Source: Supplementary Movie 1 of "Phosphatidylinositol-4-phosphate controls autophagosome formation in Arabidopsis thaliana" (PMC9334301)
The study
The authors ask whether the lipid phosphatidylinositol-4-phosphate (PI4P) has a role in autophagy in Arabidopsis roots. They starve seedlings of nitrogen and carbon to induce autophagy, block PI4-kinases with the drug PAO or lower them genetically, and follow autophagy proteins by biochemistry and live microscopy.

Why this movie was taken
It belongs to a set of three checking the condition of root cells in the imaging assay. This one is the nutrient-rich (+N, 30 min) condition, without starvation or PAO; the others are starvation with DMSO and starvation with 60 µM PAO. Live confocal imaging of root epidermal cells of a 7-day-old seedling. Green: GFP-ATG8a, a protein that can be diffuse in the cytosol or form puncta on autophagy structures. Magenta: propidium iodide, added after the 30 min to test cell integrity. Single panel; 30 frames over 145 s (about 5 s apart). Scale bar 10 µm.

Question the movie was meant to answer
In nutrient-rich roots, how much does the cytoplasm move over about two minutes, how is GFP-ATG8a distributed, and where is the propidium iodide signal?

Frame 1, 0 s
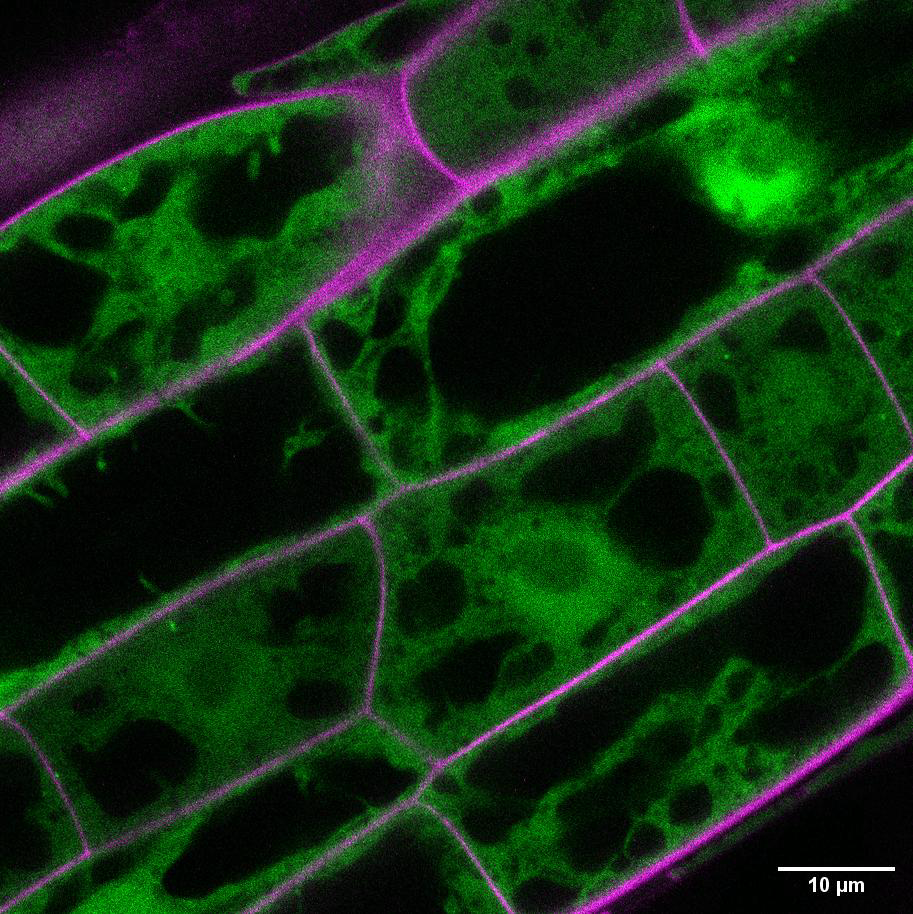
These root epidermal cells are intact and nutrient-fed, with little sign of autophagosome formation. Each is a walled box in which one or several vacuoles press the cytoplasm into a thin cortical layer, a pocket around the nucleus and strands crossing between them. In living plant cells, myosins running on actin normally keep this cytoplasm streaming and the strands remodelling, which takes ATP, so movement over the next two minutes will test whether the cells are healthy enough to serve as a baseline for starvation and PAO.

GFP-ATG8a is mostly diffuse: it fills cytosol and strands and is excluded from the dark vacuoles, with only a few small puncta. From other work, ATG8 becomes conjugated to phosphatidylethanolamine on forming autophagosomes, so a diffuse pool fits low autophagy, though one optical section cannot measure flux. The brightest patch, in a highly vacuolated cell, surrounds a rounder, dimmer area that is probably the nucleus, so it likely reflects thick perinuclear cytoplasm.

Propidium iodide, which intact plasma membranes exclude, outlines the walls and leaves the cell interiors and nuclei unstained. Its broad haze between some upper cells is probably wall cut obliquely. Cells differ in vacuole size, perhaps reflecting developmental stage or cell type.

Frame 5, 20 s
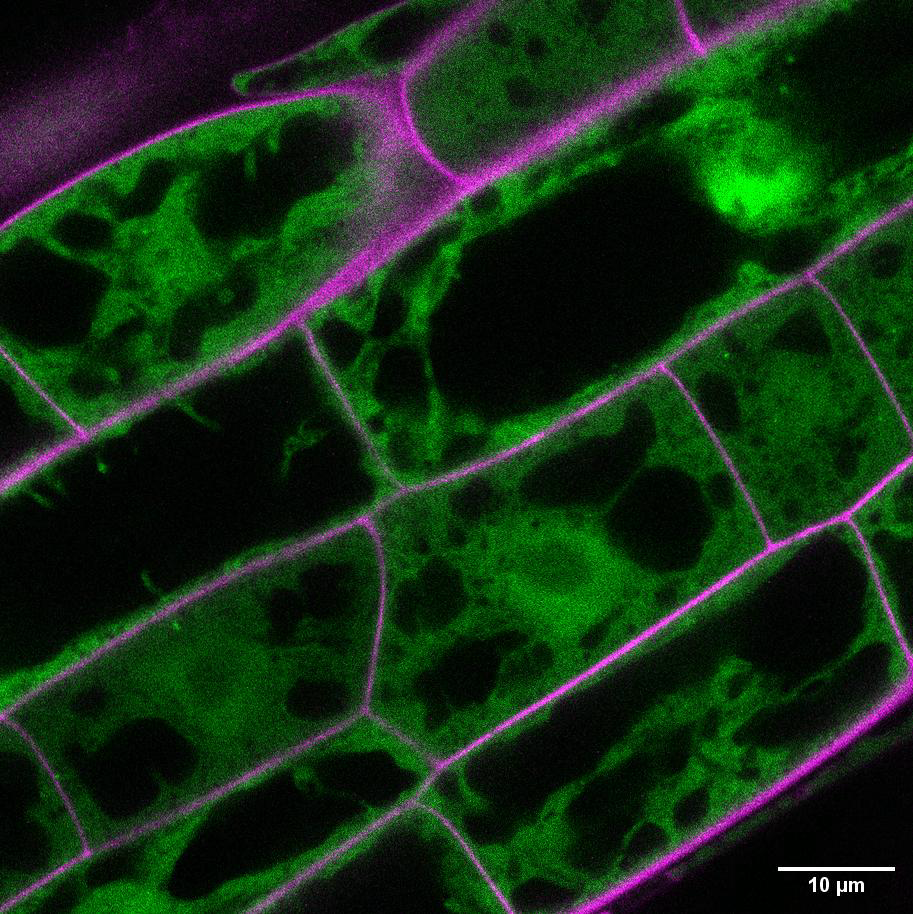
The cytoplasm is remodelling slowly inside cells that hold their overall shape, with no sign of bulk streaming. In the strongly vacuolated cell beside the thick lower wall, the strand network between vacuoles rearranges from one time point to the next: bridges shift, the small vacuolar profiles between them change outline, and the thin strand separating two elongated profiles splits into a short loop. In the vacuolated cell beneath the dense cell left of the central one, the strand between two large profiles also thickens around a small loop. Walls move by less than 0.2 µm, so sideways drift cannot explain this. A slow change of focus can explain some of it, because the bright perinuclear patch is already shrinking. Actomyosin pulling on strands, with flexible tonoplasts yielding, probably drives the fastest local changes.

Motion is uneven: the cells with denser cytoplasm change less, and in the central cell the vacuoles beside the nucleus become only slightly more lobed. GFP-ATG8a remains mainly diffuse and moves with the strands, and its few puncta show no clear increase. Propidium iodide still marks only walls, so the remodelling is happening in intact cells.

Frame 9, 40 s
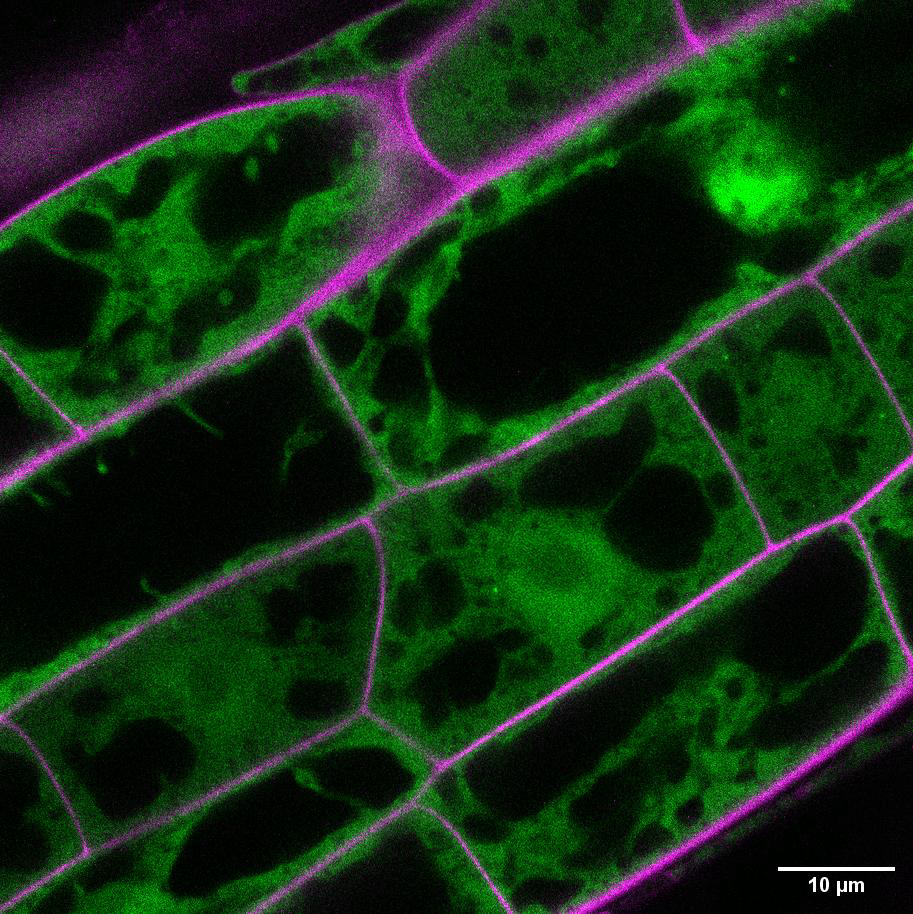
The cytoplasm keeps remodelling at a similar, modest pace over these 20 s, again mostly in cells where thin strands run between vacuoles. In the lower vacuolated cell, strands and small vacuolar profiles rearrange into a tighter mesh around a small ring that was already there, probably cytoplasm around a vacuolar lobe. In the upper cell, fingers of cytoplasm projecting into the vacuole now appear as separate small profiles; strands or tonoplast folds cut at a different level would explain this, so they need not be bodies released into the vacuole. The central cell's vacuole lobes also change outline. At one end of the largest vacuole, the thin strand that separates it from a smaller profile weakens until, at 40 s, it has almost parted. The bright, probably perinuclear cytoplasm in the same cell keeps shrinking steadily, as expected if the focus is creeping through it, so the weakening strand may be leaving the plane too.

GFP-ATG8a stays diffuse. One punctum comes into view near the central nucleus at 30 s and stays put for about 10 s, while another in the dense cell beside it is lost from view: turnover or movement through the plane, not accumulation. Propidium iodide remains confined to walls, so these cells are still intact.

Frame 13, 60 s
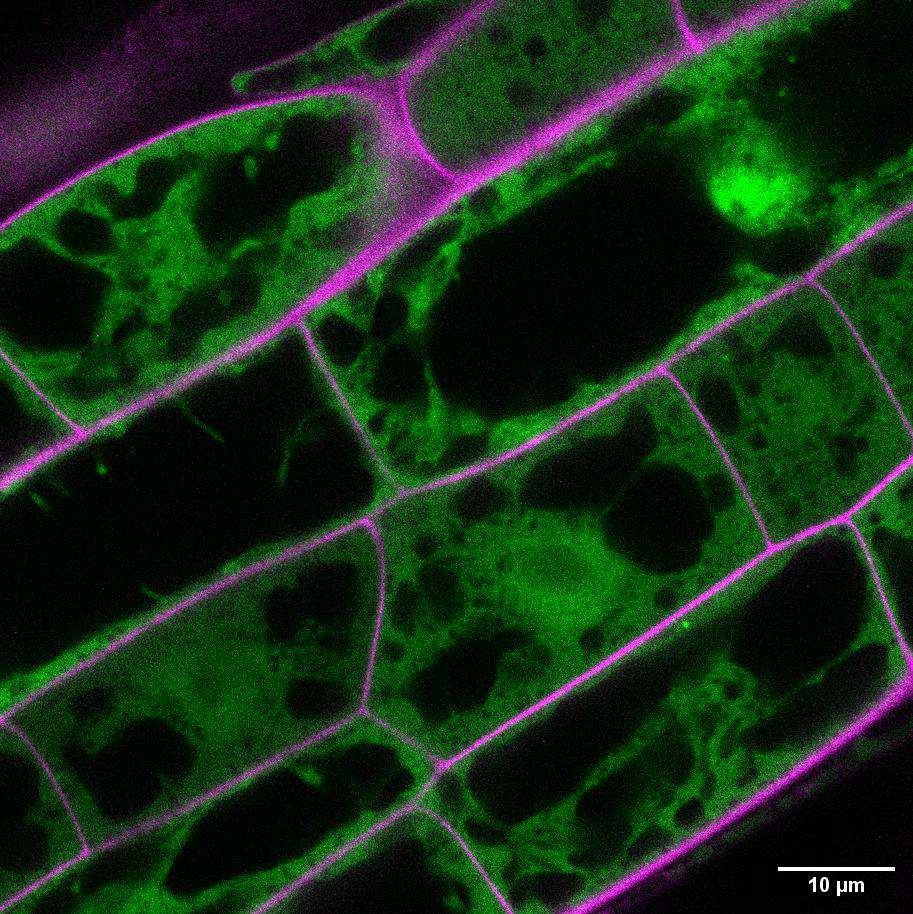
Strands between vacuoles are being lost from view in two cells while the walls around them hold still. In the cell whose strand had looped between two large vacuolar profiles, that strand thins and shortens over these 20 s to a stub on the cortical cytoplasm, leaving the two profiles open to each other. At the end of the largest vacuole, the weakened strand parts into two stubs, with a gap of roughly 1 µm by 60 s. Either the strands retracted or they slid out of the optical plane, so neither case need be vacuole fusion; the profiles may be lobes of one vacuole. In the lower vacuolated cell, the mesh opens into longer strands bordering an elongated vacuolar profile, and the central cell's vacuole lobes again change outline. Actomyosin pulling could explain these changes, alongside the slow change of focus.

GFP-ATG8a stays diffuse. The punctum by the central nucleus fades by 50 s. At the same time a bright one appears in the lower cell's cortical cytoplasm, beside the wall, within a single 5 s step, and stays through 60 s. So sudden an appearance fits a structure that moved in and stopped better than one slowly coming into focus; it may be an autophagosome at basal level. Propidium iodide still marks only walls.

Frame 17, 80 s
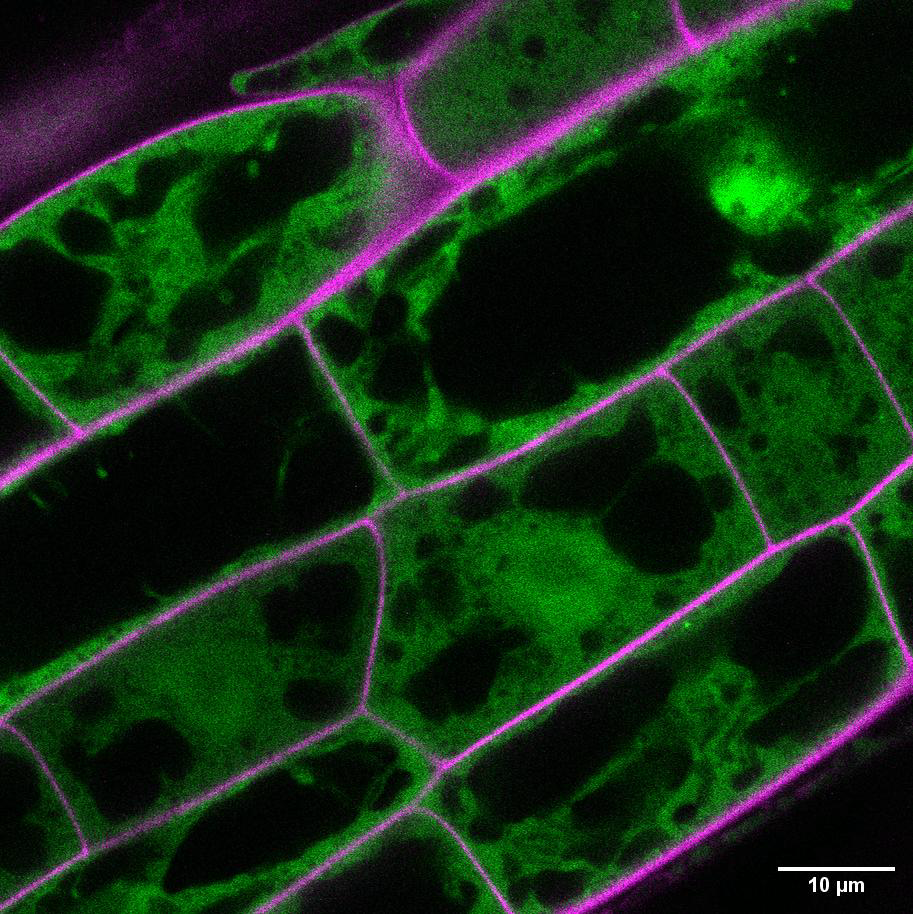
New strands now come into view where a strand had been lost. In the cell where the looped strand had shrunk to a stub, faint strands cross the smaller vacuolar profile by 65 s along a different path, and by 80 s a thin line also links the stub to the opposite cortex, so that strands border several vacuolar profiles. This reappearance argues against lasting vacuole fusion and favours strands and vacuole lobes shifting, or different parts of one cytoplasmic sheet passing through the plane. In the lower vacuolated cell, the strand between the two elongated profiles, present from the start, stays straight and intact while the mesh beside it keeps rearranging. At the largest vacuole, by contrast, nothing reverses: the gap between the two stubs widens slightly and the bright perinuclear cytoplasm goes on shrinking.

GFP-ATG8a remains diffuse. The cortical punctum in the lower cell outlasts the 10 s seen earlier: it stays almost stationary through 80 s, though slightly dimmer, so it is probably held in stagnant cortical cytoplasm or tethered there. Propidium iodide still marks only walls.

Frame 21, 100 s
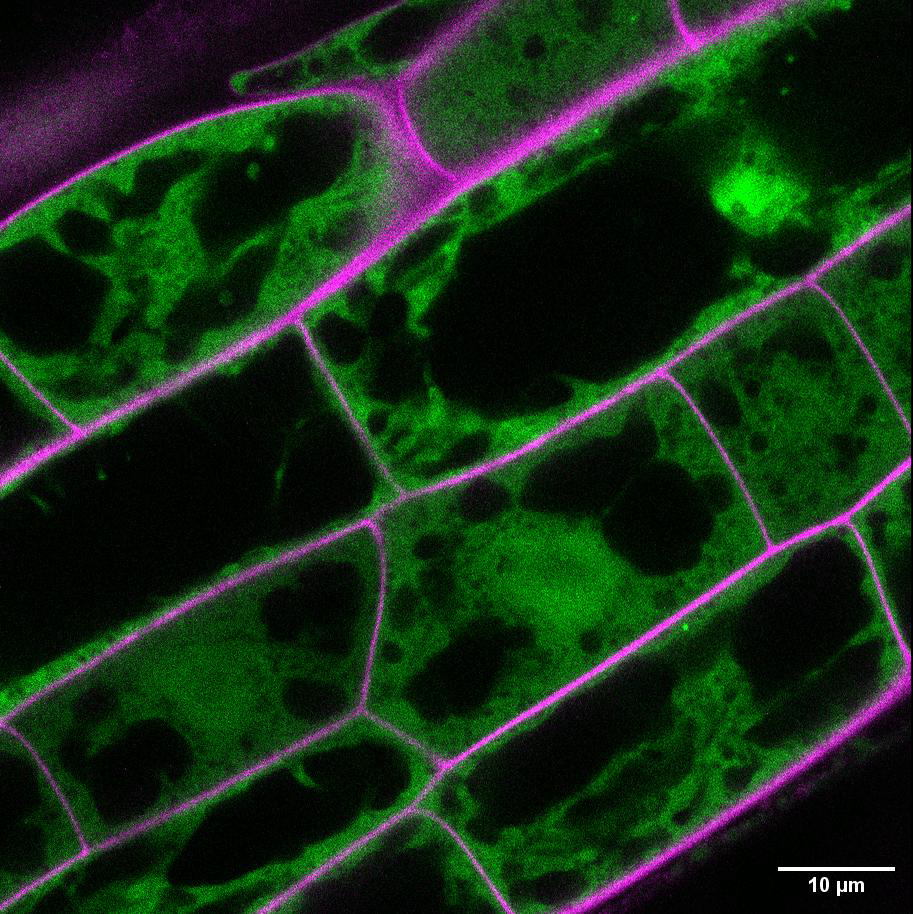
The newly seen strands are lost again, so they do not settle into a fixed network. In the cell with the branched strands, the branches thin by 85-90 s, the last one around the small end profile fades after 95 s, and by 100 s little more than a stub projects from the cortical cytoplasm into one continuous vacuolar profile. A gap that opens, is crossed and opens again suggests vacuole lobes and strands shifting reversibly, though different strands passing through the optical plane would look similar. In the lower vacuolated cell, the mesh folds more tightly and one long strand becomes wavy, as if under less tension, while the strand between the other two elongated profiles persists. Uneven actomyosin pulling probably explains the difference. Cells with denser cytoplasm change little, and the gap at the largest vacuole only widens, to about 2 µm.

GFP-ATG8a remains diffuse. The lower cell's cortical punctum stays in place and brightens again from 90 s, so its earlier slight dimming was not breakdown. Propidium iodide still marks only walls, and its wall signal has strengthened since the start while cell interiors have not brightened in that channel, which supports intact plasma membranes.

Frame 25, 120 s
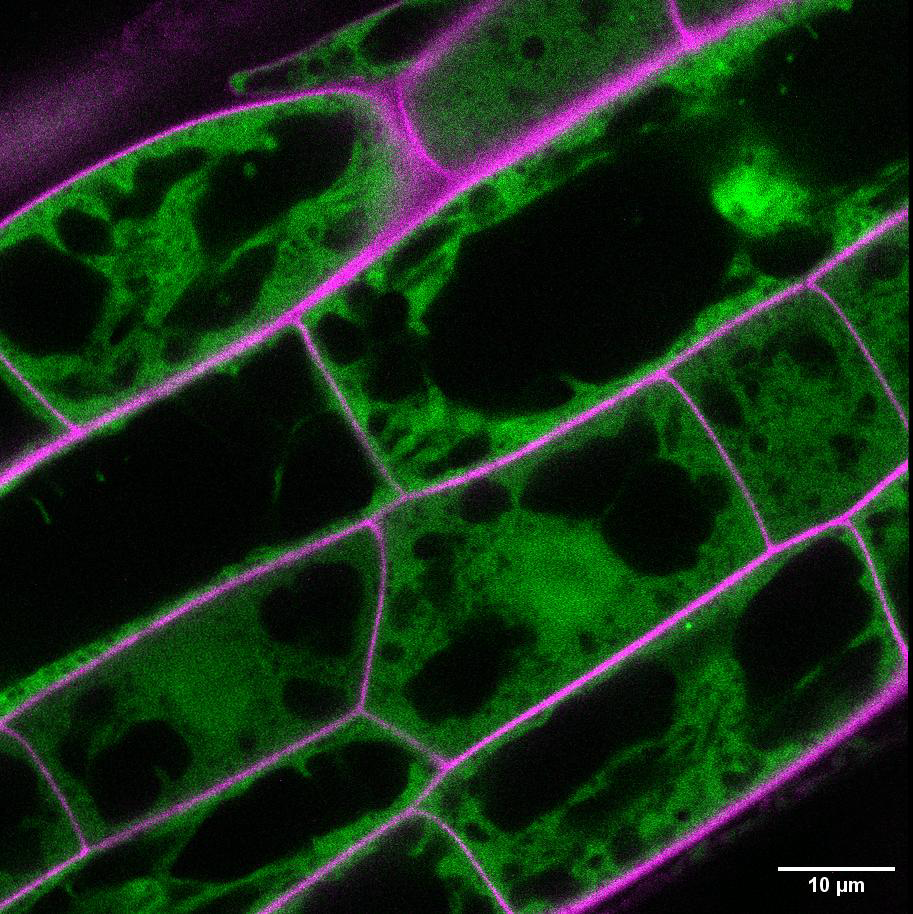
The strand network keeps turning over, and a strand that had seemed stable now joins in. In the lower vacuolated cell, the long strand between the two elongated vacuolar profiles fades in its middle from 110 s and is seen as separate segments by 115-120 s. Part of it has probably thinned or bowed out of the optical plane, so this need not be severing. In the adjacent mesh, strands line up into roughly parallel bundles, as expected if they are pulled along shared actin tracks. The cell that lost its bridge stays open, with only short cytoplasmic stubs along its edge.

Cells with denser cytoplasm are not static either: left of the central cell, neighbouring vacuolar profiles join into one heart-shaped outline, probably lobes of one vacuole shifting through the plane.

GFP-ATG8a stays diffuse without a rise in puncta. The lower cell's cortical punctum holds its place, which supports tethering or stagnant cortex. Propidium iodide still marks only walls, so the cells remain intact.

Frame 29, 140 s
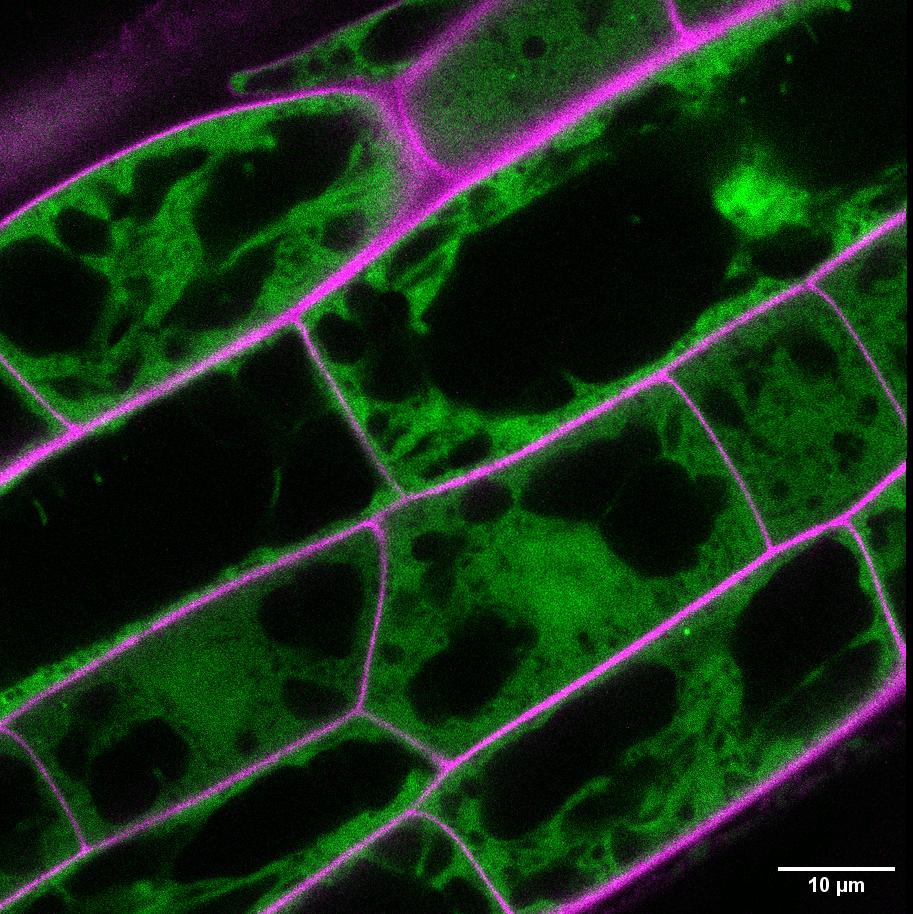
The cells keep changing slowly to the end of the interval, and the strand that had broken up is visible along most of its length again. In the lower vacuolated cell, the segments between the two elongated vacuolar profiles persist through 130 s, then by 135-140 s form a thin, nearly continuous line. It had therefore probably bowed out of the optical plane rather than been severed. In the mesh beside it, bundles keep shifting and a strand along the large vacuole thickens, while fine branched strands come into view in the cell below. The heart-shaped vacuolar profile loses its notch and the gap at the end of the largest vacuole widens to over 3 µm. Both have changed in one direction only, so a slow change of focus may explain them as well as a moving tonoplast.

GFP-ATG8a remains diffuse; the cortical punctum stays put, with no general rise in bright puncta. A fainter spot strengthens at one fixed place inside the largest vacuole's profile, perhaps the tip of a strand entering the plane. Propidium iodide still marks only walls. Over 140 s, then, these nutrient-fed cells have stayed intact, with local strand movement that is probably actomyosin-driven but no bulk streaming, a modest baseline for starvation and PAO.

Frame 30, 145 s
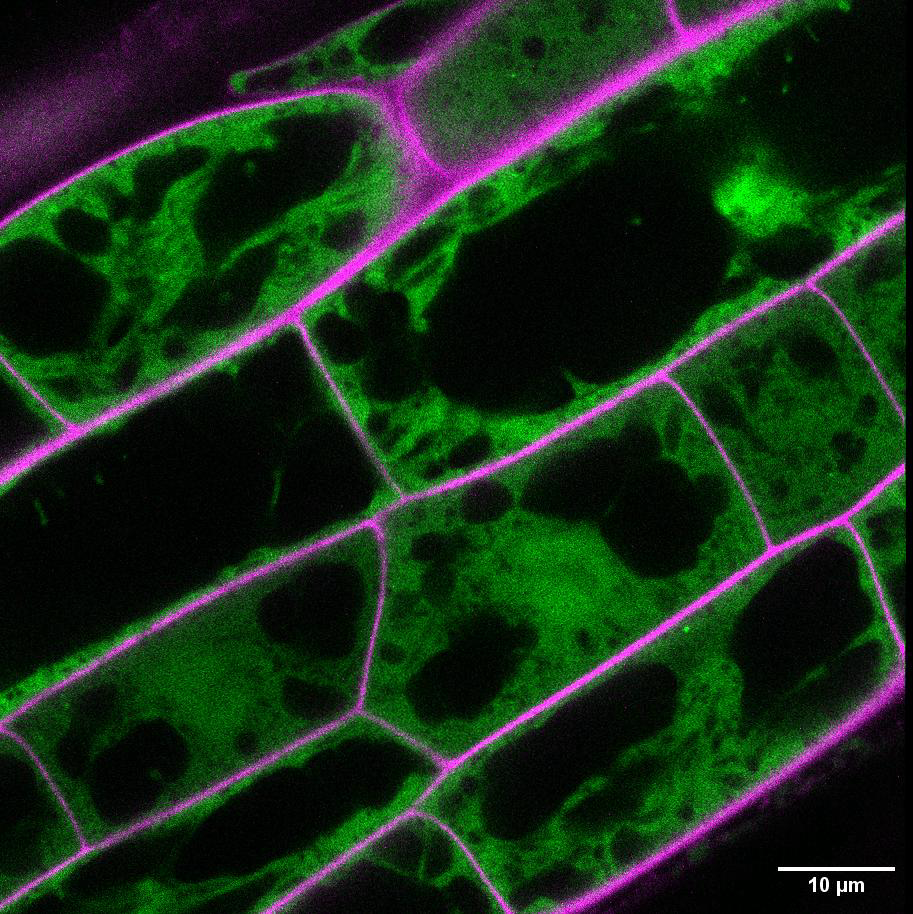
The cells are still remodelling at the last time point, but 5 s brings only small adjustments. In the lower vacuolated cell, the mesh of strands shifts again, while the thin strand between the two elongated vacuolar profiles stays visible, which supports the view that it was never severed. In the cell left of the central one, a finger of cytoplasm poking into the vacuole now appears as a small spot apart from the edge, probably the same finger or a tonoplast fold cut at another level rather than a body delivered to the vacuole. Nuclear regions and the largest vacuole hold their places.

GFP-ATG8a ends as it began, mainly diffuse; the cortical punctum is in place, slightly dimmer, within its earlier fluctuation. Propidium iodide still marks only walls. Nutrient-fed cells thus kept their membranes intact and their cytoplasm locally mobile throughout. Effects of starvation or PAO can be judged only against the companion movies, and unevenly moving cells should be compared with similarly vacuolated ones.

